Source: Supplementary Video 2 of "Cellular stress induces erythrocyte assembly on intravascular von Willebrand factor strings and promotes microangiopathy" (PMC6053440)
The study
The authors perfuse human erythrocytes, either unstressed or stressed (for example by hypertonic solution), through microfluidic channels and test whether and how they interact with von Willebrand factor and with endothelial cells that release it.

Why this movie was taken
It is one of four matched sequences combining unstressed or stressed erythrocytes with unstimulated or stimulated endothelium. According to the supplement, this one shows unstressed erythrocytes in a channel coated with human umbilical vein endothelial cells (HUVECs) stimulated with histamine to release von Willebrand factor. The printed label confirms red blood cells (RBC) on HUVEC, isoosmolar Ringer solution, 1.5 dyne (per cm²) and 10 minutes, but does not mention histamine; that part rests on the file order. Single greyscale panel, label-free reflection interference contrast microscopy (RICM), used to view interactions of cells with the channel surface. No fluorescent marker. The printed clock runs from 0 to about 19.6 (unit not printed, presumably seconds) over 47 frames. Scale bar 20 µm.

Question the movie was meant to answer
How do unstressed erythrocytes under flow behave at the surface of stimulated endothelial cells?

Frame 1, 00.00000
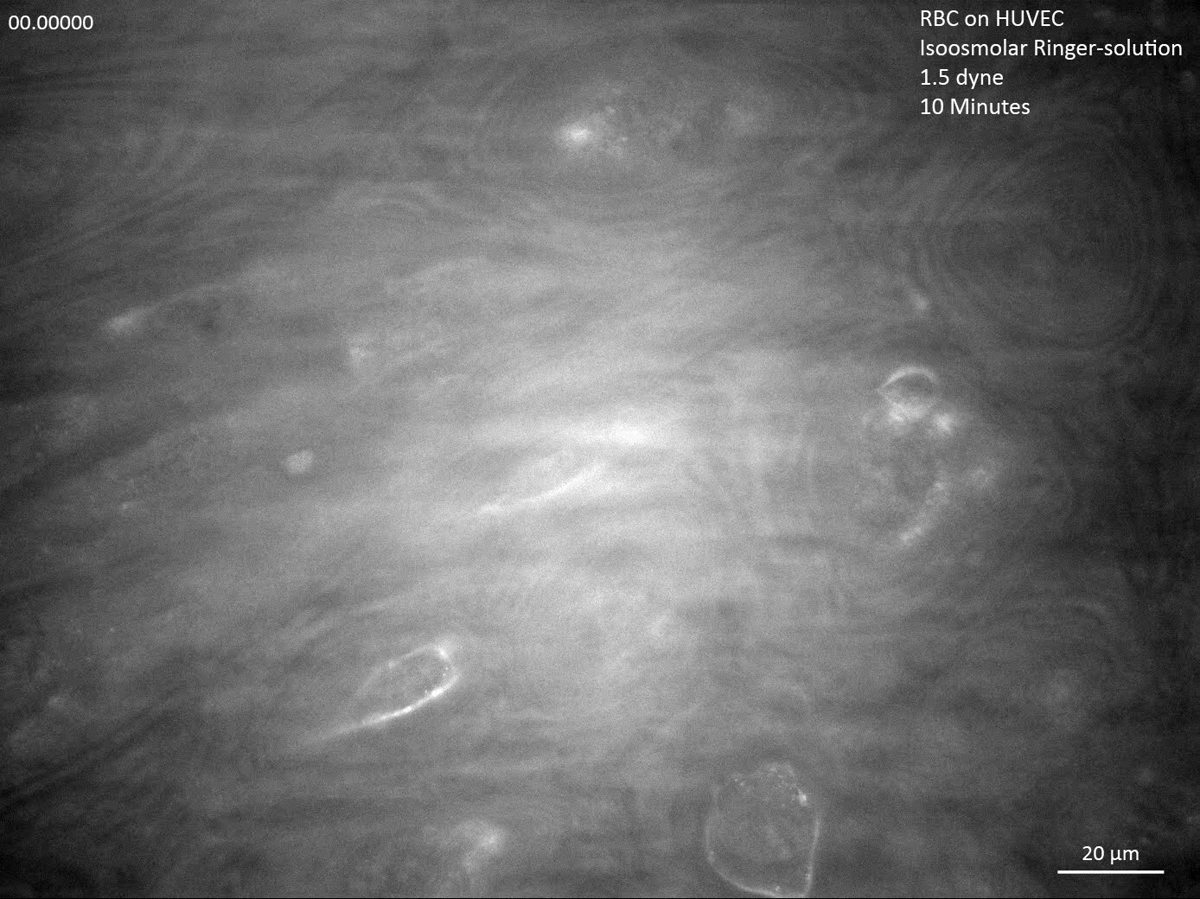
A sheet of human umbilical vein endothelial cells lines this channel while unstressed erythrocytes are perfused across it at 1.5 dyne per cm². Endothelial cells store von Willebrand factor in Weibel-Palade bodies. Histamine drives its exocytosis, and in other work the released multimers stay partly anchored as strings that catch platelets and also calcium-loaded erythrocytes, whereas untreated erythrocytes did not adhere with or without histamine (PMC5332109). A healthy erythrocyte is deformable, keeps most phosphatidylserine on its inner leaflet and carries a negatively charged glycocalyx, so it would be expected to pass without lasting attachment. Whether this endothelium was stimulated is doubtful: the matched unstressed sequence filed as video 1 prints 50 µM histamine and this one prints none, so the two files were probably exchanged and this is probably the unstimulated layer. Von Willebrand factor is unlabelled and cannot be identified here either way.

At the start, the endothelium forms a textured layer crossed by soft streaks, which could be its own grain or cells passing above. The closed outlines in it, roughly 10 to 25 µm across, are probably nuclear bulges or cell margins, since most are too large for an erythrocyte of about 8 µm. The small arc-edged body beside a beaded endothelial cell and the compact spot across the field are nearer that size, but one frame cannot show whether either is a held erythrocyte or endothelial structure.

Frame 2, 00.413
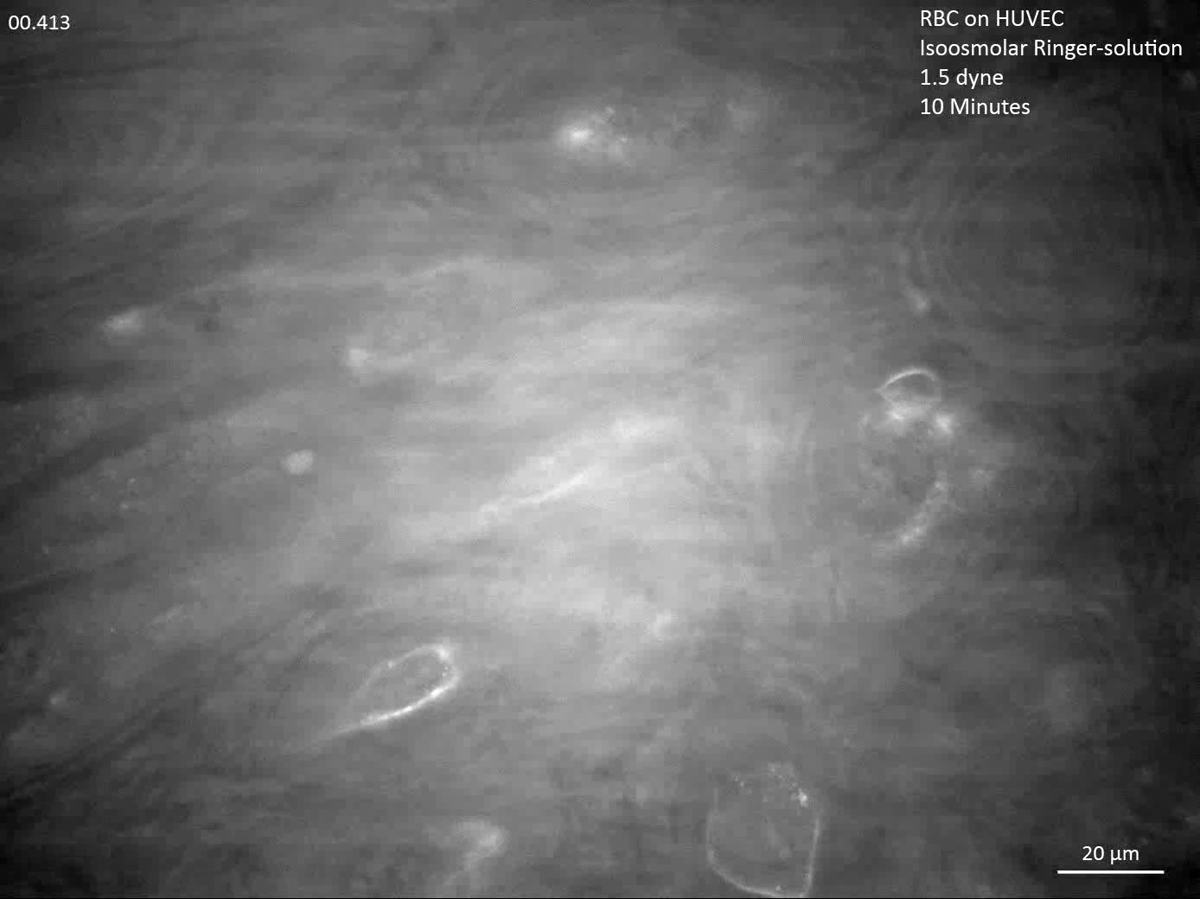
The endothelial layer holds its place while the material above it is replaced, as expected if erythrocytes are streaming past without being caught. The sharply outlined endothelial structures, including the tapered loop and the large rounded outline, keep their position and shape, and so does the fine oblique grain, whereas part of the broad, soft streaking is rearranged. The changing streaks are therefore likely erythrocytes blurred by motion and defocus above the surface, and the fixed ones belong to the endothelium.

The speed fits. If the clock is in seconds and the medium is about as viscous as water, 1.5 dyne per cm² gives roughly 150 per second of wall shear, so a free cell 4 µm above the surface would travel about 250 µm between these frames, roughly the whole field.

The compact spot and the arc-edged body have not moved, so neither is freely flowing. They could be endothelial structures or cells already held, but no new attachment is visible.

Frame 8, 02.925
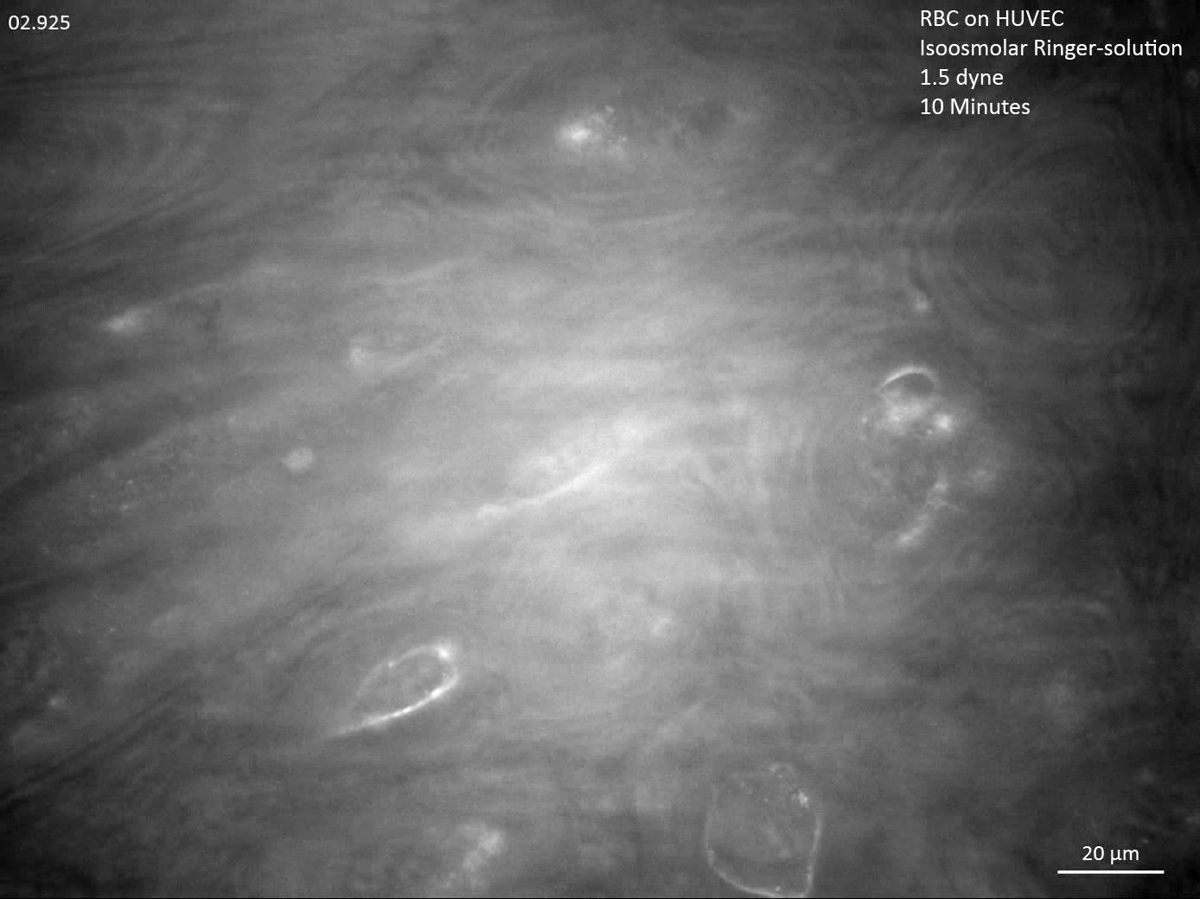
The erythrocytes keep passing over the endothelium without being caught: for about 2.5 s the blurred bands above the layer change from frame to frame, but no new body stays behind. A cell slowed by repeated bond formation and breakage would roll or creep, and should appear as a discrete body advancing in short steps. None can be followed, although a stop shorter than the roughly 0.4 s sampling interval could be missed. This fits intact, unstressed membranes offering few sites for adhesion, but it cannot show whether von Willebrand factor is present beneath them.

The endothelial cells show no visible retraction or reshaping. The central oblique ridge also persists throughout, so it is probably a cell margin or fold, unlike the changing streaks around it. The compact spot and arc-edged body neither drift nor visibly swing under the flow; firm attachment or endothelial origin therefore seems likelier than a loose, flexible tether.

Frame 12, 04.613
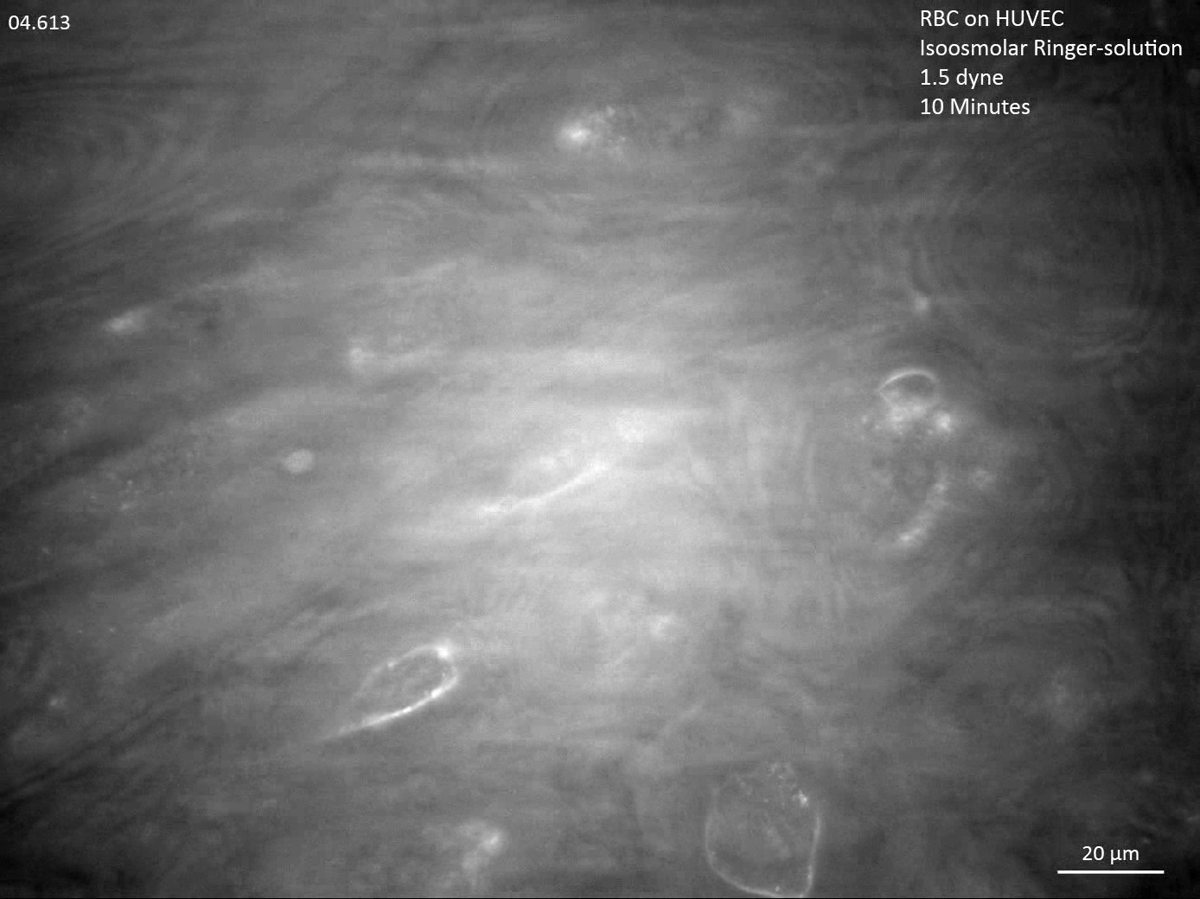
The erythrocytes still do not settle on the endothelium: the soft streaks above the layer keep being replaced over these 1.7 s, and nothing new stays behind.

One brief exception is worth noting. At clock 03.764 a diffuse bright patch, roughly 10 µm across, appears on the endothelial cell beside the speckled bright area near the upper edge, and it is absent from the samples on either side. Its rounded rather than streaked form suggests a cell that slowed or paused close to the surface for less than about 0.85 s. However, a faint endothelial feature is already present there, so a passing cell may only have altered the light it reflected. Either way, no lasting bond formed. A single sighting cannot show rolling or any involvement of von Willebrand factor.

The endothelial outlines, the compact spot and the arc-edged body keep their shape and place, so the monolayer shows no visible contraction or detachment on this timescale.

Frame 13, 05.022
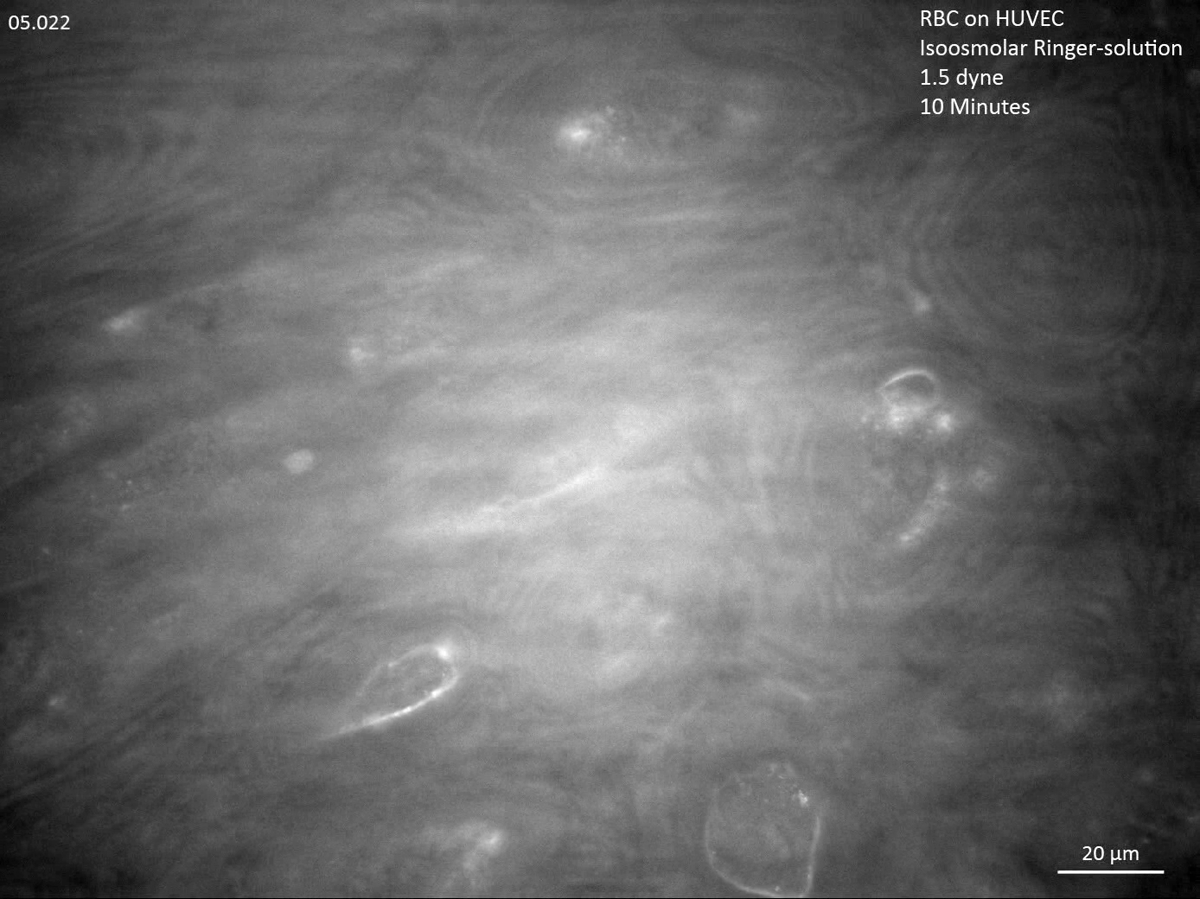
The erythrocytes continue to stream over the endothelium, and over this 0.4 s none can be seen to attach. The soft bands are redistributed again, while the tapered loop, the large rounded outline, the compact spot and the arc-edged body all stay in place.

The central ridge now seems to continue into a broad glow beyond its lower-left end, roughly 15 µm long. An endothelial cell could not extend a margin that far in 0.4 s, so this is more likely light from passing erythrocytes overlapping a fixed fold.

A short line, about 8 µm long, stands out above and to the right of the large rounded outline. A fainter curved line has been present at this site since the first second, so this is probably an endothelial fold that shows better as the cells above it change. An erythrocyte touching down there would be expected to add a complete outline, and none is seen; the evidence still favours free passage.

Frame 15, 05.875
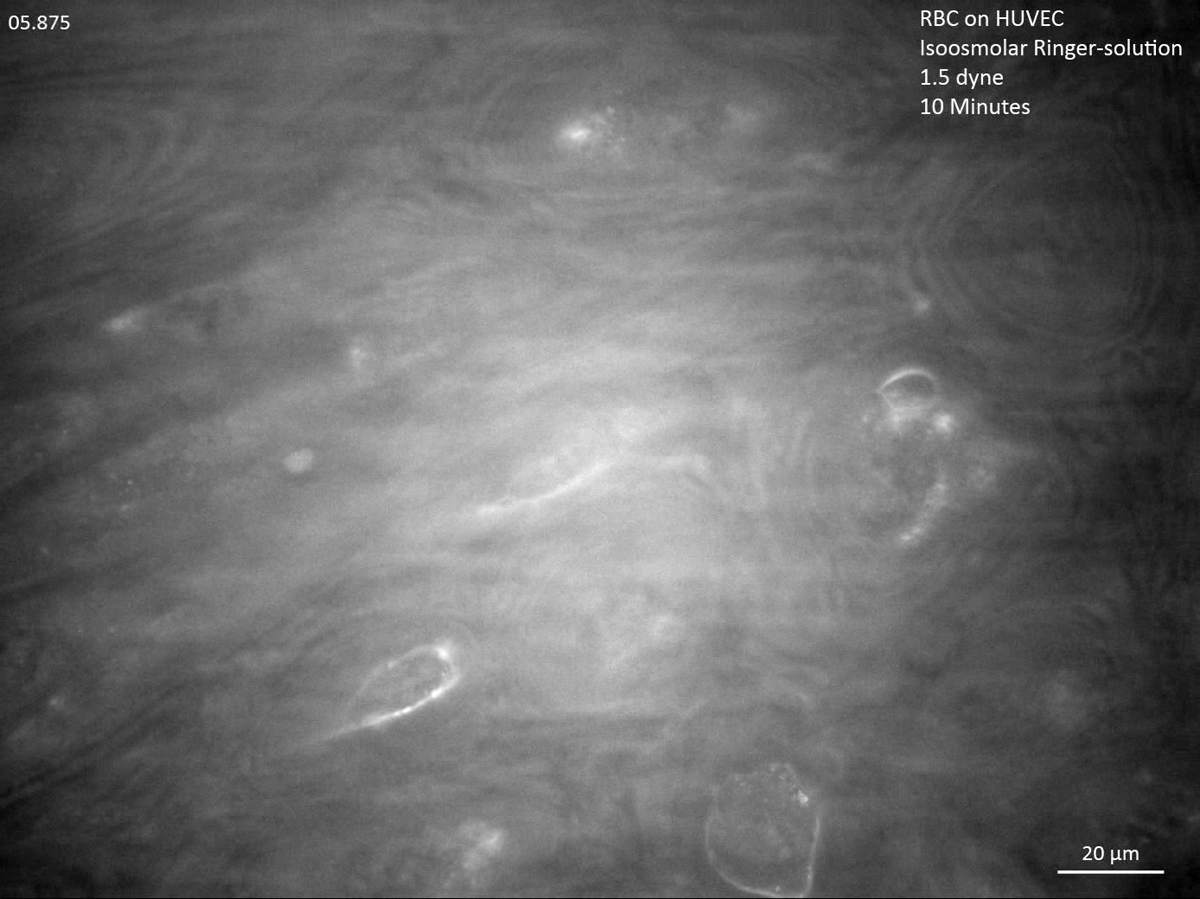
The erythrocytes still pass over the endothelium without visible capture, and neither ambiguous feature looks like adhesion. The glow beyond the lower-left end of the central ridge is still there at clock 05.434 but gone by 05.875, leaving the ridge with a distinct end. Light from passing cells therefore remains the better explanation than movement of the endothelial margin. A thin curved line now shows more clearly beyond the ridge's other end. It is probably part of the same cell margin or fold, seen better as the overlying cells changed.

The short line near the large rounded outline is dimmer again but has not moved. A free erythrocyte would have travelled away, and a held one should show a closed rim, so the fixed endothelial fold remains the likeliest reading. The endothelial layer otherwise shows no measurable retraction.

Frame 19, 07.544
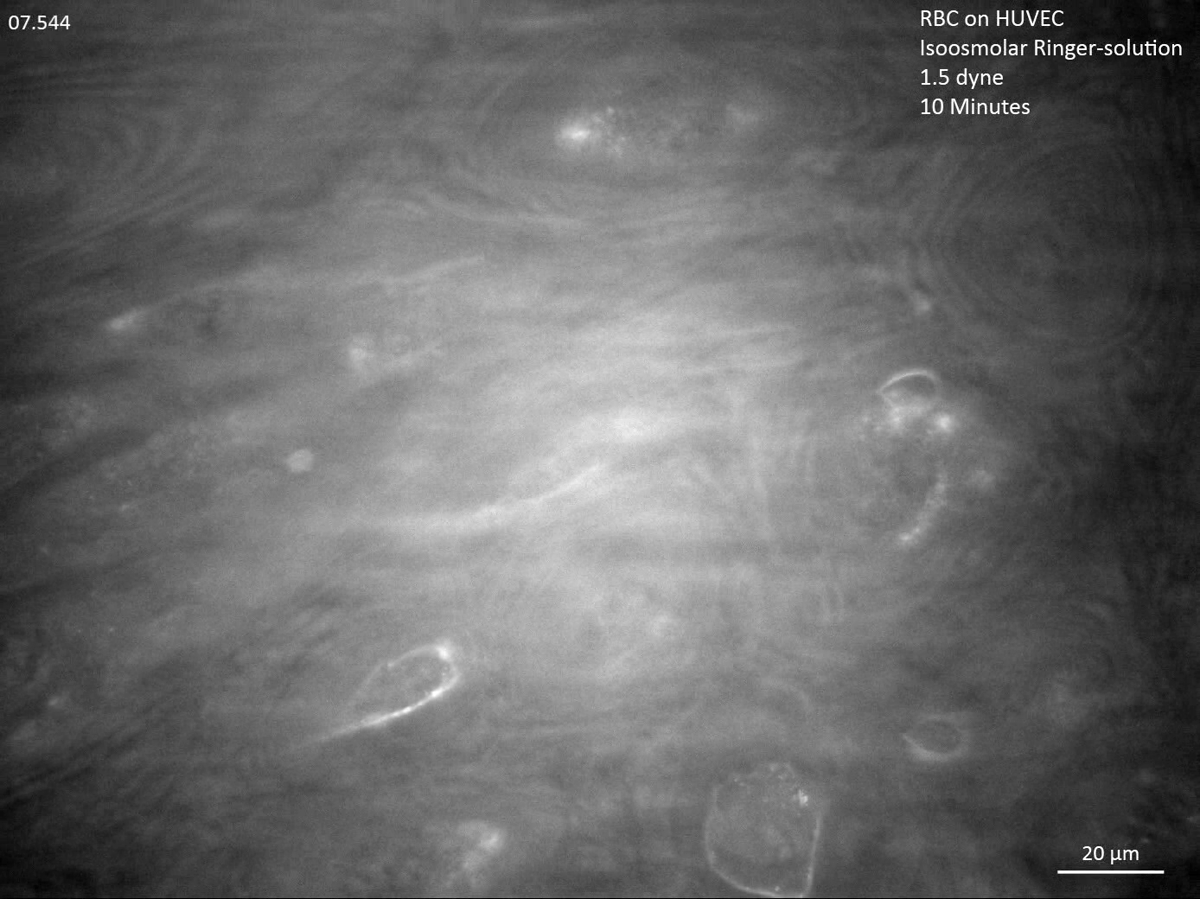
An erythrocyte has probably stopped at the endothelial surface, the first candidate capture in this movie. Between clock 06.695 and 07.135 a closed outline, about 12 by 8 µm and drawn to a point at one end, appears to the upper right of the large rounded endothelial outline, where nothing comparable was visible before. At 07.544 it is still there, displaced by no more than about 1 µm, whereas a freely flowing cell near the wall should have travelled tens of micrometres or more. Something is therefore holding it against the shear. Von Willebrand factor is one possible tether, although an unstimulated layer should display little of it. Membrane contact or local surface relief could also slow a cell, and two samples cannot separate a brief pause from firm adhesion.

Most erythrocytes still stream past. The glow at the central ridge's lower-left end returns, and the curved line beyond its other end comes and goes in place, as expected if passing cells change how well a fixed endothelial margin shows.

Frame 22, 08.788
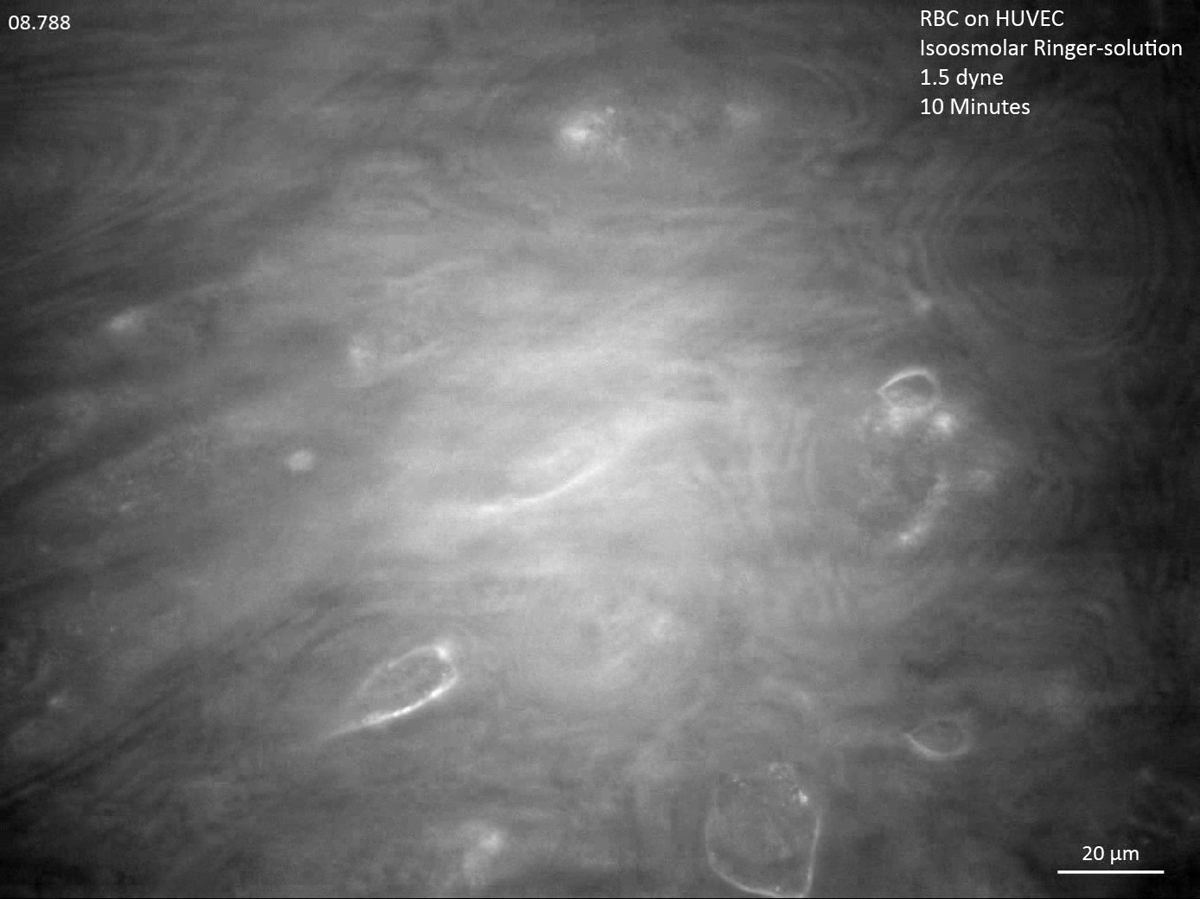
The probable captured erythrocyte remains held at the endothelial surface, so this is now more than a momentary pause. Its outline has stayed in place, within about 1 µm, from clock 07.135 to 08.788, at least 1.65 s, while the surrounding cells keep streaming past. It keeps its teardrop form, about 12 by 8 µm, narrowing to the same point since it arrived, roughly along the streaks. A deformable erythrocyte anchored at a small site would be drawn out this way by shear, the point marking the upstream attachment. However, the frames do not resolve flow direction, and the tether could be von Willebrand factor, another adhesion molecule or local surface relief.

The arc-edged body has had a closed outline of similar size, pointed toward the same side, since the first frame. The likeness makes a previously attached erythrocyte more plausible than endothelial structure, though its unchanging form does not settle it. The central endothelial margin again only varies in visibility, without retraction.

